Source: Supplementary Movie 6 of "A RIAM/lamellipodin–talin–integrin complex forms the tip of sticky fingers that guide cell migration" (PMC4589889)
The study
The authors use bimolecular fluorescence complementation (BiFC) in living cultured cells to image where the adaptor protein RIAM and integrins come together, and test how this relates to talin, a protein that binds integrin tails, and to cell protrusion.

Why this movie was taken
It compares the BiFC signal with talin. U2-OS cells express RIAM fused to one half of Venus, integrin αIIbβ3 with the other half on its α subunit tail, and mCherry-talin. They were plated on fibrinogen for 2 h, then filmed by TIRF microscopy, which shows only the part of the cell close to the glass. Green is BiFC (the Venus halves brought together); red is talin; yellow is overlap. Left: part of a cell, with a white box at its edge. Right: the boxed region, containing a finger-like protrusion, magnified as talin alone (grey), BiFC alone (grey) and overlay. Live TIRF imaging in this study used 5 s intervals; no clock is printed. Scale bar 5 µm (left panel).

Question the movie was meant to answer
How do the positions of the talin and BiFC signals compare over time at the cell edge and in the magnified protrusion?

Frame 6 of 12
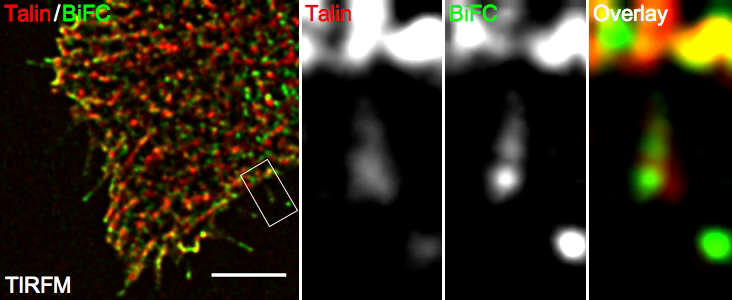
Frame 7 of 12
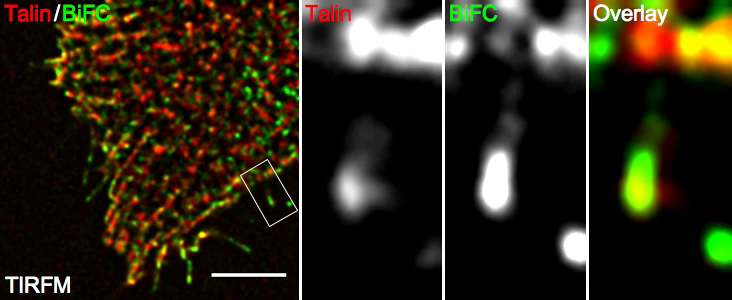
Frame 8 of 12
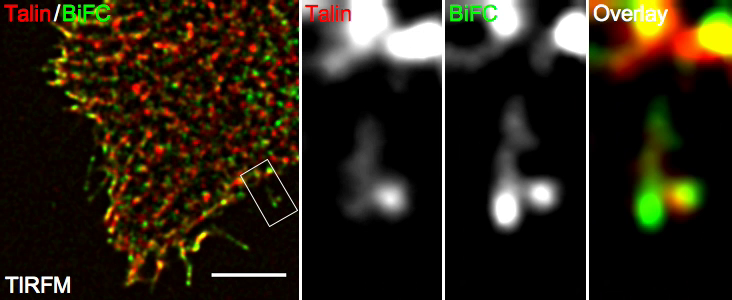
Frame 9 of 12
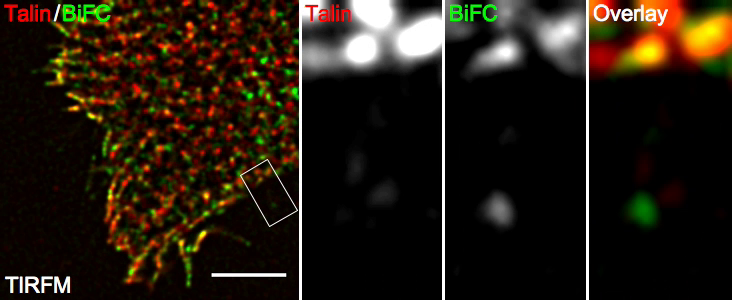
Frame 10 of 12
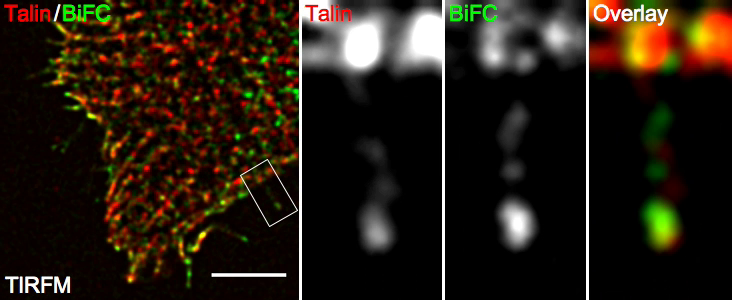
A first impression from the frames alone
Talin twice gathers at a finger tip that already carries RIAM–integrin complexes. Frames: in frame 6 the tip has a compact BiFC peak while talin is a diffuse wedge, and in frame 7 talin condenses onto the outer half of the BiFC rod. In frame 9 the tip keeps modest BiFC with almost no talin, and in frame 10 talin returns with a peak nearly matching BiFC. Established: joined Venus is very stable and slow to mature, so BiFC marks complexes formed earlier. Inference: talin may cycle on and off a longer-lived RIAM–integrin tip pool, so a tip complex could have talin-loaded and talin-poor states within one finger's life. A change in height alone should scale both signals together, but the talin:BiFC ratio changes. The order cannot show which protein arrived first, because BiFC persists after pairing, and frame 10's rise is also partly a return to the glass.

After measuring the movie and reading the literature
Talin flicker at finger tip mostly display effect
At one cell-finger tip the adaptor protein talin seems to vanish and return while RIAM–integrin complexes stay, but in the unclipped part of the same movie both signals changed in the same direction in 10 of 11 steps, so this clip does not show talin cycling.

Missing tests first: this movie has no membrane marker and no stated channel timing, so height and exposure delay cannot be tested directly. No other movie shows talin. The evidence is one finger over 12 frames, with three other tips or spots in the same cell for comparison.

Talin is the bridge that holds RIAM and integrin together at the tips of finger-like protrusions. The first reader proposed that talin comes and goes at one tip while the RIAM–integrin signal stays. The sequence is visible in the magnified panels: diffuse talin in frame 6, condensed in 7, almost none in 9, back in 10. But those panels are stretched: BiFC saturates, and weak talin, up to about 8-13 grey levels in the frames that could be fitted, is shown as black.

In the left panel the tip is not clipped. There talin and BiFC changed in the same direction in 10 of 11 steps, and their ratio changed twofold in none of the 11. Both fell from frame 8 to 9 and both rose from 9 to 10. In frame 9 talin was weak but above the 99th percentile of blank areas. The apparent talin-only loss is therefore largely made by the display. The paper itself notes that tips sometimes lift out of the TIRF plane (Fig. 1b legend), so height is a natural cause of the joint change, though a change in the amount of whole complex would look the same.

Part of the observation survives. In a tight disc the ratio falls 2.6-fold over frames 6-8 and recovers by 10. In frame 8 most talin is at a side spot that also carries BiFC, and the finger is moving sideways. A branch or side contact could explain this without talin turnover.

Results against my reading: other tips track less well. One separate spot changed in opposite directions in 4 of 4 steps in the tight disc, though 3 of 4 agreed in the wider one. Twofold ratio jumps occurred in 3 of 26 steps (tight) or 5 of 26 (wide), none on this finger. The ratio also showed no clear dependence on brightness of the kind a pure height effect might give.

Fig. 2a shows this same finger, with both channels faint at 35 s and back at 40 s; Supplementary Fig. 3a shows talin relative to BiFC differs between tips. The nearest other paper, PMC8456781, supports integrin tethering before talin activation in filopodia but follows MYO10 over time in the passages read. I leave true cycling at about 12%.

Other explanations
1. Talin cycling on a longer-lived BiFC pool: about 12%. For: r=3 ratio dip in frames 8-9; 2-fold jumps at other tips, and a green spot whose talin and BiFC moved oppositely in 4 of 4 steps at r=3 (but 3 of 4 together at r=6). Against: 0 of 11 two-fold steps here; talin present in frame 9.
2. A second structure beside the finger: about 40% as a contributor, compatible with the best explanation. For: two BiFC spots in frame 8, talin mainly at the side one; a faint talin spot at y 188-194, x 80-82 in frames 9-12. Against: its position in frame 8 is not identical, and it is weak.
3. Whole complex gained and lost, not height: cannot be separated here without a membrane marker.
4. Static misregistration: rejected as whole cause; offset constant at 0.65-0.95 px in x.
5. Bleaching: rejected; left-panel means fall 32% (red) and 59% (green) gradually, with no dip at frame 9.

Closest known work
PMC4589889 (source, opened): nearest; same finger, reports co-localisation and tip lift-off, not cycling.
PMC8456781 (opened, passages): U2-OS filopodia, integrin tethering by MYO10 then talin activation; live imaging in those passages follows MYO10, not talin against RIAM.
PMC7305319 (opened, passages): actomyosin makes RIAM leave talin in vitro; no tips.
PMC7980258 (opened, passages): filopodial tip actin regulators are heterogeneous with FRAP half-times of 5-25 s for the fastest; talin and RIAM not named there.
PMC12871151 (not opened, abstract opening only): RIAM–talin engagement and adhesion dynamics.
Left as new: nothing established; only a possible, untested ratio dip in one finger.

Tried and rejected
Drift: smooth, at most 2.3 px overall. Duplicate frames: none. Overlay agrees with single channels, r at least 0.996. Wavelength-dependent depth: ratio change against BiFC change gave no clear relation (Spearman -0.26 at r=3, p 0.19; -0.37 at r=6, p 0.06), so it gives no support for a simple height effect with a redder, deeper field. LifeAct control used the clipped inset: mostly 0.11-0.15, but 0.02-0.07 in frames 3, 4 and 12; weak. Vinculin ratio run not used: tip picker left the tip. A first blank-noise test (13 sites) suggested frame 9 talin was in noise; the larger test shows it above the 99th percentile, so I no longer claim it is undetectable. Literature search on channel timing found nothing relevant.

